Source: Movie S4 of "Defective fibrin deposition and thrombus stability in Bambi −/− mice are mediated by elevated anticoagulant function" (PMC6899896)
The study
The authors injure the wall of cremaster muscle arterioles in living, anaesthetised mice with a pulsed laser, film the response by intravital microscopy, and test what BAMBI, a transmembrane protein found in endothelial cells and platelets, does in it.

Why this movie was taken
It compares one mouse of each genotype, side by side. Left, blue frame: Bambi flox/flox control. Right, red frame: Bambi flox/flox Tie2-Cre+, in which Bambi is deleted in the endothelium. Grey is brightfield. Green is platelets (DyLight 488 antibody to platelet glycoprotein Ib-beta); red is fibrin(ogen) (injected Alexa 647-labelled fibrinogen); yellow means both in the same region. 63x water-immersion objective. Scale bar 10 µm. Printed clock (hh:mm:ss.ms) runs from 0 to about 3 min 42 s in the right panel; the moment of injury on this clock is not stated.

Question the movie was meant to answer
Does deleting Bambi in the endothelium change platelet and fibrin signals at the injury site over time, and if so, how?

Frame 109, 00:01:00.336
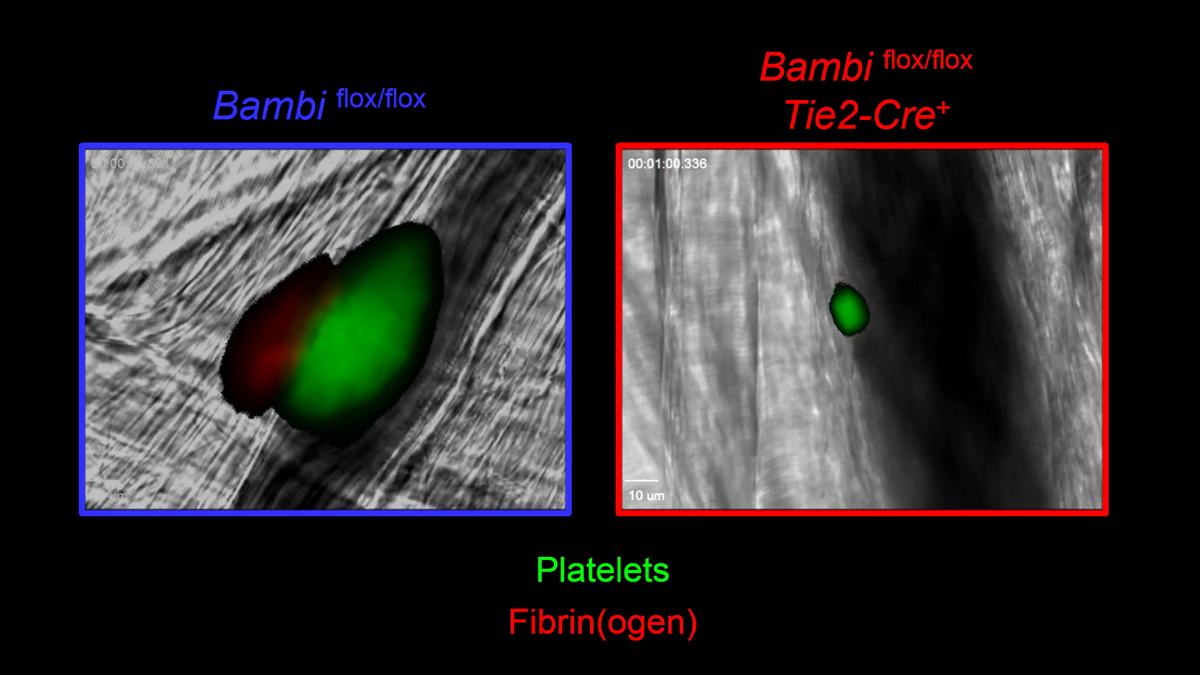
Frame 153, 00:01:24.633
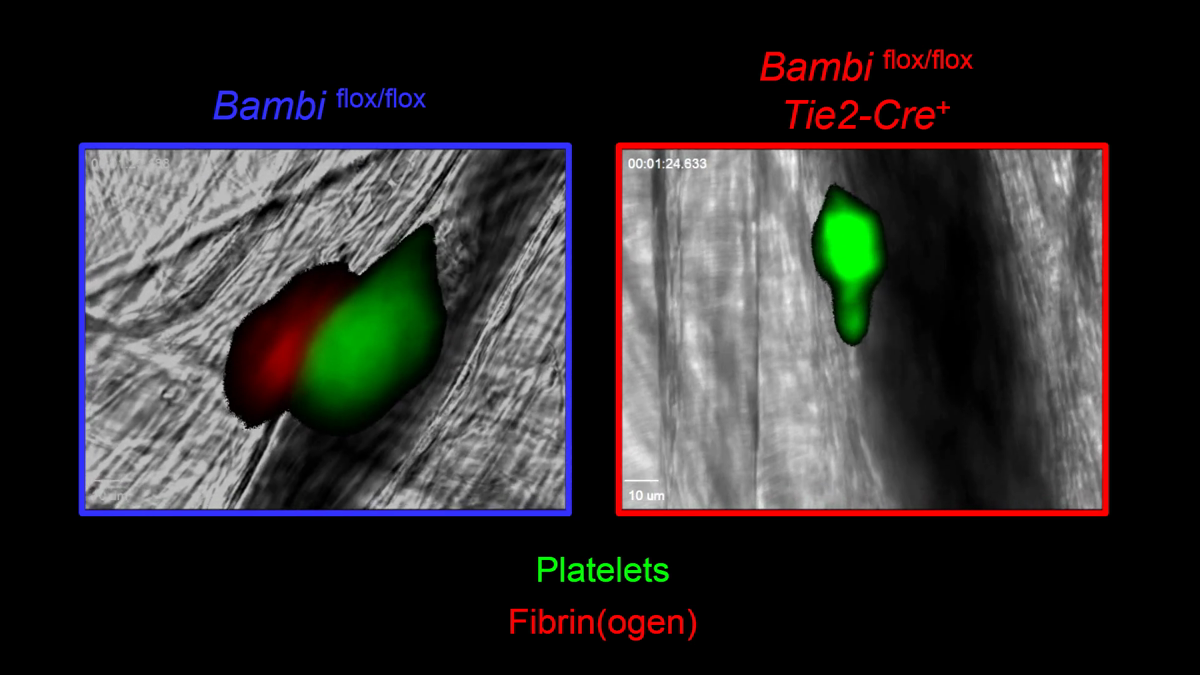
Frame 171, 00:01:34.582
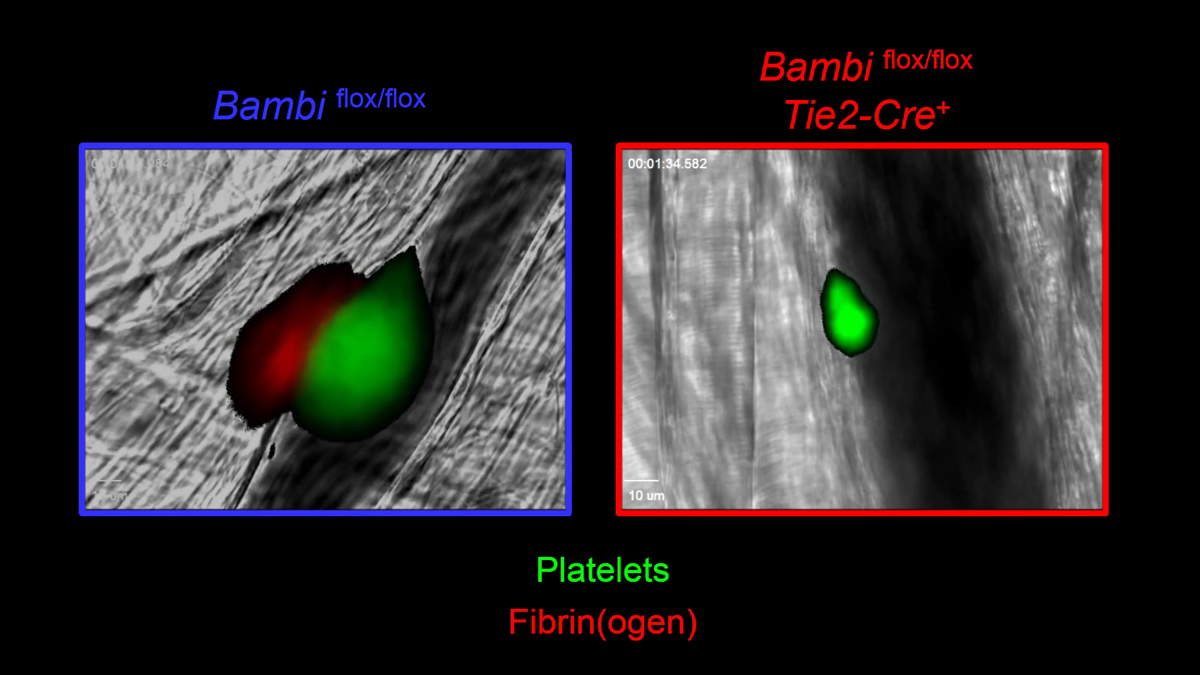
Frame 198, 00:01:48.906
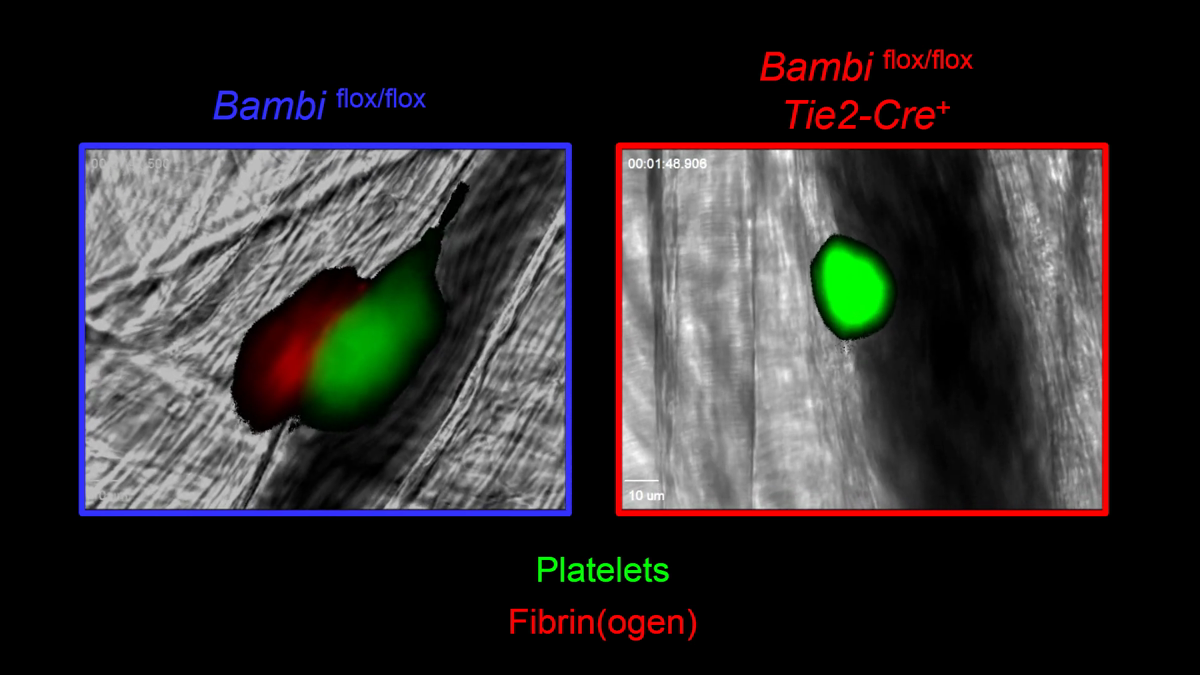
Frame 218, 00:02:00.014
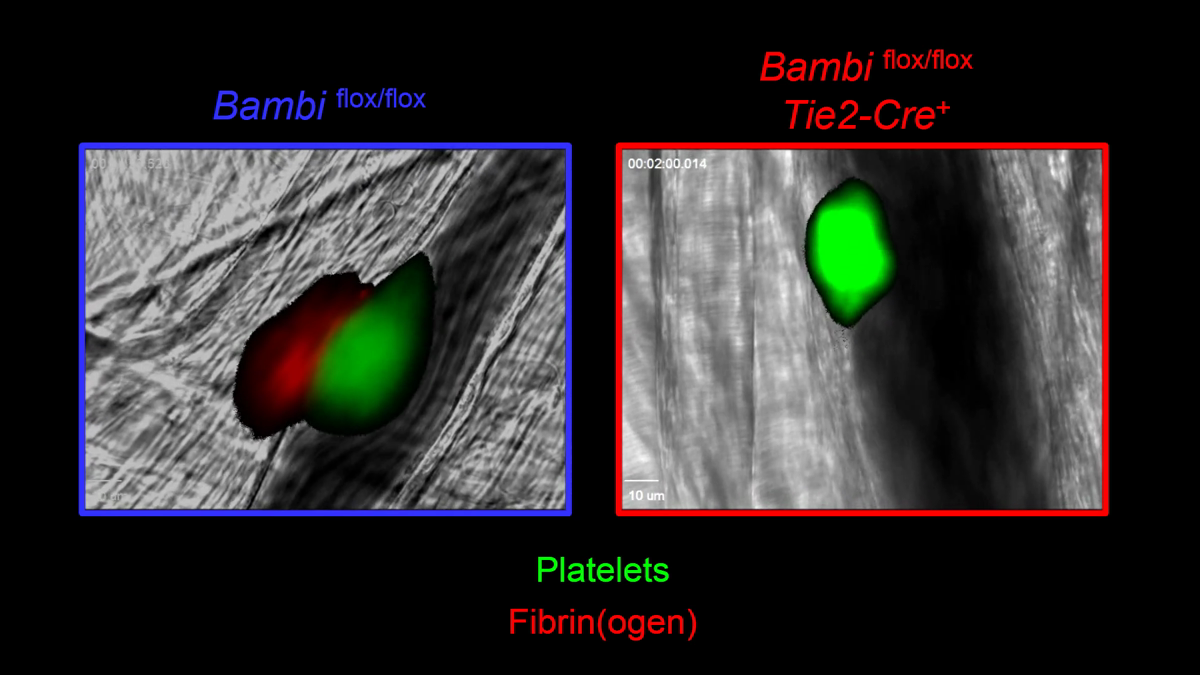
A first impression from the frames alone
The thrombus builds and breaks in a repeating cycle, and the interval between breaks lengthens. Seen: four major platelet losses at about 91, 122, 159 and 207 s, each followed by regrowth at nearly the same wall site. The intervals are therefore roughly 31, 37 and 48 s. Length before loss (about 50, 45, 36 and 45 µm) does not rise steadily, so one fixed critical length is unlikely. Inference: drag grows with the mass until cohesion or adhesion fails, as in a relaxation oscillator. The lengthening could reflect a less adhesive wall, slower recruitment, changing flow, or slight stabilisation as fibrin(ogen) appears. Three intervals cannot establish a trend.

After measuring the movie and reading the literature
Clot breaks off repeatedly, without a lengthening rhythm
In one mouse vessel whose lining lacks Bambi, a platelet clot really does grow, break off and regrow (five losses), but the apparent slowing of the rhythm disappears when an overlooked early loss is included, and it is not seen in any of three other injuries with enough losses to check.

What could not be tested comes first: there is one Tie2-Cre injury in the set, no flow or force measurement, and a saturated, cropped signal. Cause and mechanism stay untested.

What is seen is a real build-and-break sequence. Platelets pile up on the wall, slide or snap off downstream, and a new pile starts close by. Four large losses are complete at 91.3, 122.2, 159.9 and 207.8 s, giving intervals of 30.9, 37.7 and 47.9 s. Tissue hardly moves vertically, and masses can be seen leaving.

The lengthening does not hold. A fifth, small aggregate left at about 36 s, making the sequence 54.5, 30.9, 37.7, 47.9 s. The 91-s loss left a third of the area behind, so the next cycle began ahead. From first deposit to loss the cycles last 32.7, 30.4 (about 40 corrected), 29.4 and 43.5 s. The last is the longest, but there is no steady rise.

Other movies agree: 0 of 3 panels with enough losses lengthen. A Bambi-null injury with control IgG breaks eight times, with gaps rising to 46.3 s and falling to 13.1 s; a wild-type injury with hirudin breaks irregularly; a wild-type injury with IgG breaks at shortening gaps. Breaking and regrowth occur in 3 of 4 Bambi-null panels and 2 of 2 hirudin panels, but also clearly in one wild-type panel, so they are not unique to Bambi loss.

Scarce fibrin is a reasonable, inferred reason. The control beside this injury forms much fibrin and loses only pieces. But two anti-thrombomodulin panels show little fibrin without large losses, and the wild-type IgG clot lost more than half with some fibrin present. In the main movie, late fibrin(ogen) stays at the upstream foot while platelets leave, which argues against it lengthening the cycle. Mean growth slows, though early growth does not. Drag overcoming adhesion is plausible but unmeasured.

The source paper already reports the main fact: more emboli in these mice, with less fibrin (Fig. 5C,D), and Fig. 5A shows the clot nearly absent at 30 s and large at 60 s. It attributes this to raised TFPI and thrombomodulin and reports rescue by blocking both. A related paper counts emboli under P2Y12 blockade. What remains new is the interval, which shows no reproducible pattern, and a possible downstream shift of the restart site, seen in one injury and contradicted by its first aggregate.

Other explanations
1. Progressive stabilisation as fibrin(ogen) appears (about 7%). For: red signal appears from about 145 s and the last cycle is longest. Against: the red spot at the upstream foot stays while platelets leave at 160 and 208 s; cycle 3, which ends after red appears, is the shortest from onset (29.4 s).

2. Slower recruitment as a contributor (about 15%). For: mean growth falls from 231 to 181 px/s. Against: early growth is the same (9.8-10.1 s) in 3 of 3 cycles starting near zero; cropping at the top biases later rates.

3. Relaxation oscillator with a fixed critical size (about 15%; untested mechanism). For: the four major maxima lie within 7,034-9,040 px. Against: the fifth loss was 606 px, sizes are cropped, and in S5 KO+IgG peaks before loss range from about 3,400 to 12,500 px on the plot. The size-duration correlation there (rho 0.89, p=0.007) follows from roughly steady growth and shows no threshold.

4. Drift, focus or splicing artefact (below 2%). Vertical drift is 1 px or less; sliding masses and remnants are visible.

These overlap and need not sum to 100%.

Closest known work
PMC6899896 (source; opened in passages): nearest known. Same mice and same repeated embolization, counted per 3 min. Left over: only the interval order, which shows no reproducible pattern here.
PMC2853564 (opened in passages): P2Y12 blockade makes mouse carotid plaque-rupture thrombi smaller and unstable, with emboli counted over 3 min. Same kind of instability, different cause and vessel; no interval analysis in passages read.
PMC3096575 (listing only; not opened): platelet thrombus formation in stenosed canine coronary arteries. Cyclic build-up and dislodgement in such models is recalled, not checked.
PMC10771506 (abstract opening only; not opened): clot-flow forces lead to deformation and embolization; general support for the drag idea.

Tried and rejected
Interval trend with the 36-s loss included: not monotone. Remnant correction: not monotone. Trend elsewhere: 0 of 3 panels. Fixed critical size: cropped and variable. S5 size-duration correlation: explained by steady growth.

Limits of the loss detector: it marks the pre-loss point up to 4.5 s early (86.8 s for the loss complete at 91.3 s), so its pre-loss sizes can be too small (662 px for the first S5 loss, about 3,800 on the plot). It missed the total loss in S6 WT+IgG at frame 245 that is obvious in the plot, so its zero counts for antibody and control panels were also checked against the plot in a check. Some S1 KO and S3 hirudin detections are near threshold. Time bases for S1, S2 and S6 are nominal. Automatic scale-bar reading failed twice. Other searches gave no closer paper on inter-embolus intervals, but searches match only titles and abstracts.

